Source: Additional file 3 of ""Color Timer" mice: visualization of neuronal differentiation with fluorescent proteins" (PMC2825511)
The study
The authors make transgenic mice carrying fluorescent reporters meant to mark different stages of neural cell development, and test how the reporters behave in embryonic and adult brain and in cultured cells.

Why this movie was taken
It is part of the time-lapse imaging of cerebral cortex from double transgenic embryos. The tissue is from an embryonic day 14.5 mouse carrying nestin/KOr (line #55, one of several founder lines) and DCX-EGFP. Kusabira-Orange (KOr, orange; apparently shown in red) is driven by the nestin promoter and second intronic enhancer, as a neural stem cell reporter, and carries a PEST sequence to shorten its lifetime. EGFP (green) is driven by the doublecortin gene region, as an immature neuron reporter. Overlap of both would look yellow. Preparation is probably as for the companion movie of another line: cortex isolated, cut by knife, embedded in collagen, imaged on an LSM5 PASCAL microscope (543 and 488 nm lasers). Single panel, 17 frames; frame interval and total duration are not stated. Scale bar 50 µm.

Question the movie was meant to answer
How do the two reporter signals in cells of the embryonic cortex behave over time, and does the colour of individual cells change or stay the same?

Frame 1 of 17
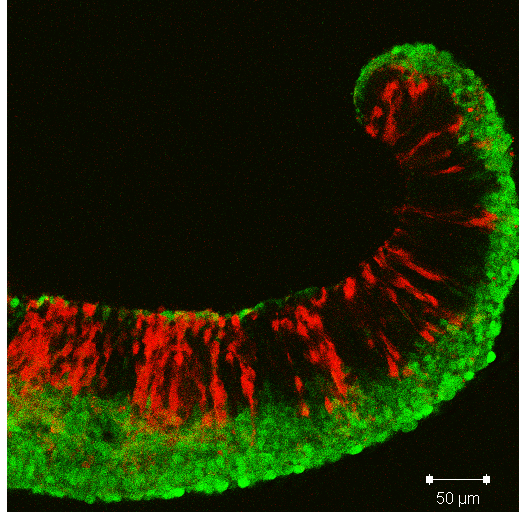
The embryonic cortical wall is dividing its labour by depth: progenitors occupy the inner ventricular zone, while their neuronal offspring collect in the outer wall. In this E14.5 piece, the ventricular surface lines the concave side of the curl, and DCX-EGFP neurons pack the convex, pial side as a layer of rounded somata.

The nestin-KOr cells have the shape expected of radial glia, with elongated bodies and thin processes running across the wall, some reaching toward the neuronal layer. Their somata lie at many depths, as expected where progenitor nuclei move between basal S phase and apical mitosis in each cycle, though one frame cannot show that movement. KOr cells are crowded in one stretch but sparse around the curl, where dark gaps probably hold progenitors expressing too little reporter, so lack of KOr does not mean lack of stem cell identity.

At the border between zones, some cells seem to carry both signals. They may be newborn neurons that have started DCX expression while KOr remains, or separate cells overlapping in depth. Thin EGFP patches along the ventricular edge are unexplained.

The test is whether individual cells exchange KOr for EGFP. PEST should make KOr fade soon after its synthesis stops, while EGFP must build up.

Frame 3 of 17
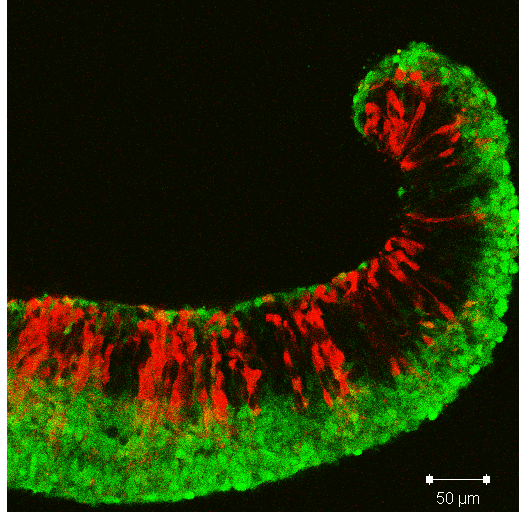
The progenitors are shifting their cell bodies within the wall, as expected of interkinetic nuclear migration. Along the inner bend of the curl, compact KOr somata gather at the ventricular surface, then longer somata extend from there into the wall. This would fit nuclei arriving for division and daughters leaving again, but no division is resolved. Some deeper somata disappear over the same interval, and different KOr cells come into view at the curled tip, so tissue moving through the optical section accounts for part of the change.

Two cells are candidates for reporter exchange. A radial cell keeps its thin KOr process across the wall, but the KOr-rich swelling at the neuronal border has shrunk and now shows mixed signal; a process left in focus against an EGFP neuron would look the same. The stronger candidate is a soma at the neuronal border of the outer bend. Between frames 2 and 3 it keeps its KOr while its EGFP nearly doubles, whereas the KOr-rich cell next to it stays EGFP-poor, as expected if one cell is starting DCX expression. EGFP spots are also more conspicuous along the ventricular edge and remain unexplained. Most KOr cells keep their signal, so no full switch has occurred yet.

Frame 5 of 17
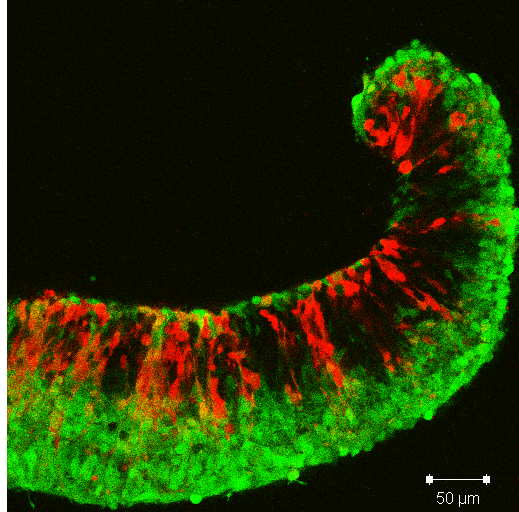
The progenitors keep cycling their cell bodies, and one may now be entering mitosis. At the ventricular surface near the curled tip, a tapered KOr cell has become a compact sphere, the shape radial glia take for apical division, though no daughters are visible yet.

Of the two exchange candidates, the radial cell looks weaker: a KOr-rich soma now sits midway along what is probably the same process, so the earlier shrinkage more likely reflected soma movement or focus. The border soma at the outer bend looks stronger. EGFP rises from about a third to half of its combined signal, while its neighbour stays KOr-rich. Both cells dim in frame 5, so the section has shifted, but focus alone should not change the ratio in one cell only.

Mixed signal has also grown in the crowded stretch, where slender cells spanning the ventricular zone now show EGFP with KOr. EGFP over the KOr cells there rises by about three quarters, against a tenth in the outer neuronal layer, so a general brightening does not explain it. DCX onset before KOr is degraded would fit, but EGFP neurons entering the optical section would look similar. EGFP bodies form a fuller row along the ventricular edge. No cell has lost KOr completely and become EGFP-only.

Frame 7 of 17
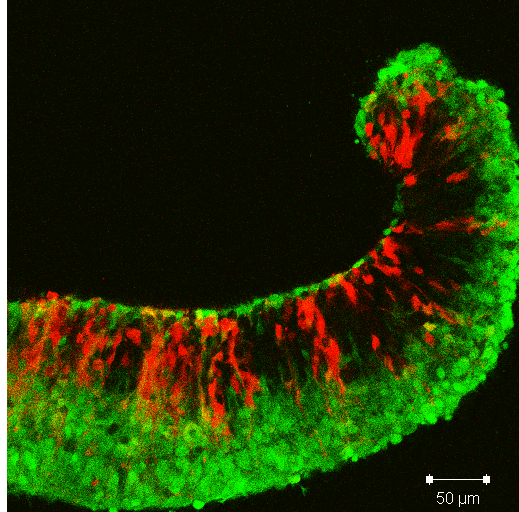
The progenitors keep moving their somata through the wall, but the suspected mitosis has not resolved: the compact KOr cell at the ventricular surface near the tip remains one body. It may be in a long mitosis or simply rounded up. Along the radial process at the bend, the KOr swelling has stretched out and signal extends further toward the neuronal border, fitting a soma being drawn basally or a neighbouring process entering focus.

Deep in the tip, one rounded KOr cell was followed by two adjacent KOr bodies, then a weaker, mixed-signal patch. This could be a basal division, probably of an intermediate progenitor, but the tip's changing profile makes focus an equal suspect.

In the crowded stretch, mixed signal peaks in frame 6 and then slips in frame 7, when EGFP also dips in the outer neurons; a shifted section, and so some overlap in depth, is likely. The border soma at the outer bend, by contrast, comes back into focus in the same place beside the same KOr-rich neighbour. Its KOr is about as strong as in frame 4, yet its EGFP is some 40% stronger, so the two reporters are now balanced. This is the best evidence so far that one cell has gained DCX-EGFP without losing KOr, although it dimmed in frames 5 and 6 and its identity across that gap is probable rather than certain.

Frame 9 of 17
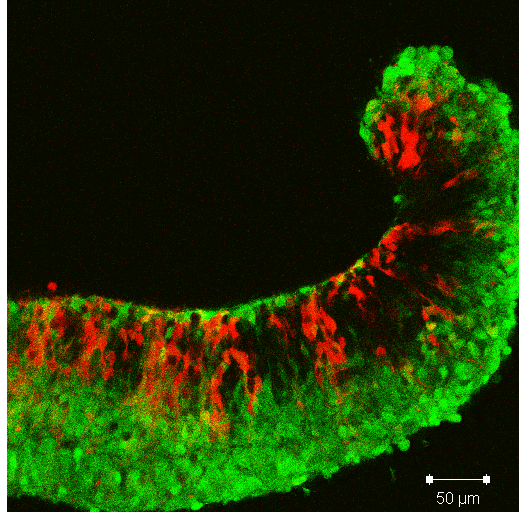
The explant appears to be shedding a cell from its ventricular surface while other progenitors keep moving and reshaping. In the crowded stretch, a rounded KOr cell bulges from the surface, then sits free beyond it with no EGFP gained. Detachment by a dying or damaged cell is likely, since neurons normally leave basally.

The compact cell near the tip disappears abruptly with no daughters in view. My mitosis suggestion therefore has no support: it may have left the section or been shed, and KOr fading alone is unlikely because its neighbours stay strong. Farther into the wall, a short KOr soma lengthens radially, and a fine process at the bend now runs from the surface cluster to the neuronal border, fitting radial glial shape.

At the outer bend, the mixed-signal soma keeps both reporters and its KOr neighbour stays KOr-rich. Co-expression, if real, is therefore stable over these frames. Rounded EGFP cells also form a more prominent mound at the tip, probably through tissue remodelling or focus rather than new neurogenesis.

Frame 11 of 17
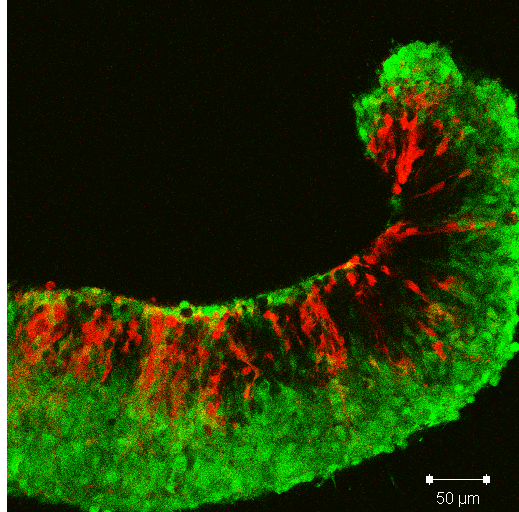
Progenitors in the tip are reaching toward the ventricle, fitting the apical phase of interkinetic migration. The large KOr cell stays broad and then, in the latest step, becomes narrow, extending to a rounded KOr body beside an EGFP spot at the ventricular surface. That body could be its apical end or another cell. A nearby spindle-shaped soma shifts roughly 10 µm inward, trailing along its radial axis, while the EGFP spot barely moves. Neuron outlines soften across the outer wall, so a focus change contributes.

Along the bend, the outer part of the radial process goes from mixed signal to mainly KOr. That is opposite to neuronal conversion and favours overlap. The border soma that had gained EGFP keeps both reporters in balance in frame 10, then is missing from its place in frame 11. KOr-rich spindles and a more diffuse mixed patch lie around that spot, so the cell has left the section or moved, and whether it would later have lost KOr stays unknown.

Round dark cells at the ventricular edge are outlined by EGFP, so some edge signal probably lies in cells or processes around unlabelled progenitors. The KOr cell I called shed now touches the surface again, so permanent detachment is uncertain.

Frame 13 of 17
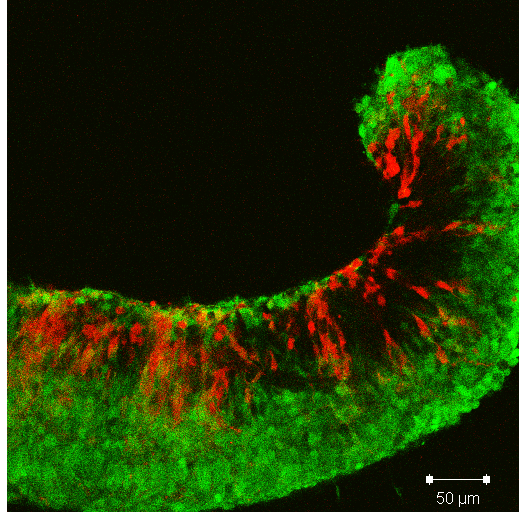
One progenitor in the tip is completing an apical run. Its spindle-shaped KOr soma travels about 24 µm further toward the ventricle, roughly 15 µm and then 9 µm, ending close to the EGFP cell at the surface. Neighbouring structures shift much less, so tissue drift cannot account for the whole movement. This is the clearest candidate for G2 interkinetic migration, which in E13 mouse telencephalon carries the nucleus about 46 µm to the apical surface before mitosis (PMC11659106). The soma stays KOr-rich with no obvious EGFP gain, and it has not visibly rounded or divided.

The large KOr "cell" beside it now separates into slender strands converging on one apical end, so my earlier description was probably of several bundled radial cells. At the outer bend, a KOr-rich spindle lengthens beside the diffuse mixed patch, which persists; the two are separate, so the patch says little about the spindle's reporter state.

To the inner side of the bend, a narrow unlabelled gap, tens of micrometres long, opens in frame 13 between the progenitor zone and the neurons, parallel to the surface. It could be a tear between the layers or a vessel entering the section. The possibly shed cell is gone from view, its fate unknown.

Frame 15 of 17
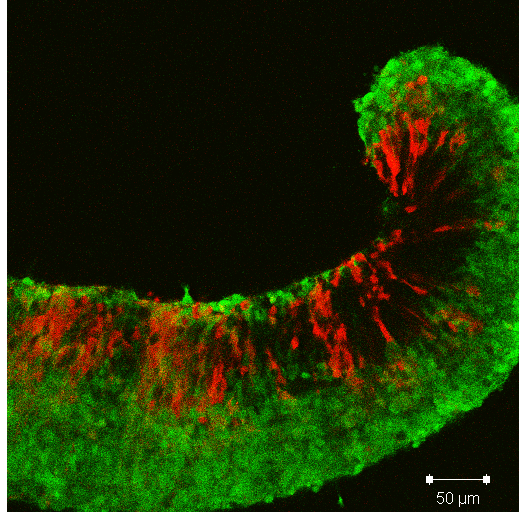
The apical run in the tip has probably paused: the KOr-rich progenitor stays beside the ventricular surface but shortens from roughly 18 to 10 µm. A soma rounding before mitosis could do this. However, it first turns faint and thin and then brightens, and the EGFP cell beside it fades to a weak spot, so a focal shift is just as likely. No daughters are visible.

The neighbouring radial cells now taper to narrow apical ends, and the rounded swelling that sat there has gone. Its soma may have moved basally, but I cannot trace it. At the bend, one KOr soma is drawn out along its radial axis, as translocating nuclei often are, while others thin to faint processes. The unlabelled gap between progenitors and neurons is widest in frame 14 and already smaller in frame 15, so it is more likely a space passing through the section, or a tear closing, than a lasting loss of cells.

A DCX-EGFP cell now sends a spike beyond the ventricular surface, and it persists. It may be a misplaced neuron growing out of the explant, or a damaged cell.

KOr-rich cells that can be followed stay KOr-rich. New diffuse mixed signal near the neuronal border is probably overlap in depth.

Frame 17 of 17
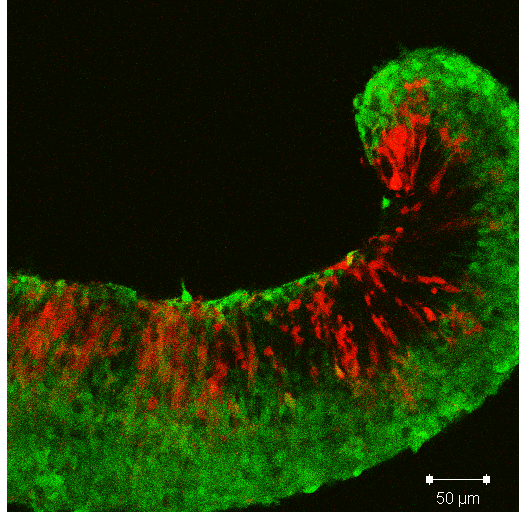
The apical progenitor in the tip may have divided: its compact KOr soma lengthens slightly, then two smaller KOr bodies, each about half its area and 10 µm apart, lie next to each other at that site. This would fit mitosis after its apical run. However, the pair lies roughly along the radial axis, whereas apical progenitors mostly cleave so that daughters separate along the surface (PMC2398773), and nearby structures change focus, so a second cell entering view is equally possible. The adjacent EGFP cell is bright again, so its earlier fading was probably focal.

Radial glia in the tip now show a rounded apical swelling and processes skirting an unlabelled space, probably a KOr-negative progenitor. At the bend, more elongated KOr somata lie near the neuronal border. Basal translocation would fit, but the one long soma that can be followed holds its depth and others appear abruptly, so new cells entering the section explain at least part of this. The gap between progenitors and neurons has closed from view. The ventricular EGFP cell keeps its spike, which reaches about 4 µm farther and tapers to a fine tip.

One bulging cell at the ventricular edge shows strong mixed signal, from co-expression or overlap. In this interval no traceable cell switches from KOr to EGFP, but slower conversion remains possible.

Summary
The E14.5 cortical wall builds outward from its ventricular surface. Radial progenitors (nestin-KOr) occupy the inner zone, and their neuronal offspring (DCX-EGFP) collect on the pial side. This arrangement is present in frame 1 and persists to frame 17; real elapsed time is unknown because the frame interval is not given.

Within it, progenitors move and reshape. KOr somata gather at the ventricular surface of the bend by frames 3–5. The clearest single movement is in the tip, where a spindle-shaped KOr soma travels about 33 µm toward the ventricle between frames 10 and 13, as expected of interkinetic nuclear migration before mitosis. It shortens by frame 15, and two KOr bodies lie near that site by frame 17, but division is not proven.

The inner wall also gains EGFP. In the ventricular zone of the flat, crowded part, EGFP over KOr cells rises about 2.5-fold from frame 1 to frame 5 and stays high through frame 16, and the ventricular edge roughly doubles by frame 12, while the outer neuronal layer rises by only about a fifth and later dims. New DCX expression would fit, as would EGFP neurons entering the section. A gap between progenitors and neurons opens in frame 13 and closes by frame 17, so the section or the tissue was shifting.

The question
The movie answers this partly, and cells differ. Most KOr cells that can be followed briefly keep their colour, best shown by the tip progenitor in frames 10–13. One soma at the neuronal border of the outer bend behaves differently: from frame 2 to frame 7 its EGFP about triples, and EGFP goes from a quarter to half of its combined signal, while the cell next to it stays KOr-rich. It then holds both reporters until frame 10 and is gone in frame 11. This is probably a newborn neuron or late progenitor starting DCX while KOr remains, so a partial transition to both colours. Its dimming in frames 5–6 leaves some doubt about identity. No cell is seen to lose KOr and become EGFP-only. The companion movie of line #70 shows a similar gain of EGFP in a marked KOr cell at the ventricular surface.

Other mixed signal, in the crowded stretch and at the zone border, varies from frame to frame, and overlap in depth probably explains part of it. Cells entering and leaving the optical section prevent tracking from start to end, so slow conversion could be missed.

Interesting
1. KOr progenitors form dense radial groups separated by KOr-poor gaps, from frame 1 onward. The reporter may be silenced in some lineages or vary with cell state. The patchiness is clear; its cause is a guess. Staining for nestin, Pax6 and KOr, with clonal labelling, would test whether the gaps hold ordinary progenitors.

2. EGFP cells line the ventricular edge, and one bears a spike projecting beyond it in frames 14–17. The line #70 companion also has EGFP cells and processes along this edge, so it is not peculiar to this line. They could be misplaced neurons, newborn cells expressing DCX early, ectopic reporter expression, or neurons carried there by cutting. Their presence is fairly certain, their identity is not. DCX, Tbr2 and caspase-3 staining in uncut and cultured cortex would help.

3. At the bend, the EGFP zone grows by roughly half in apparent thickness between frames 1 and 17, and the whole wall by roughly a fifth. Added neurons could contribute, but flattening or an oblique optical plane seems at least as likely; confidence is low. Z-stacks with EdU birthdating and neuron counts would separate these.

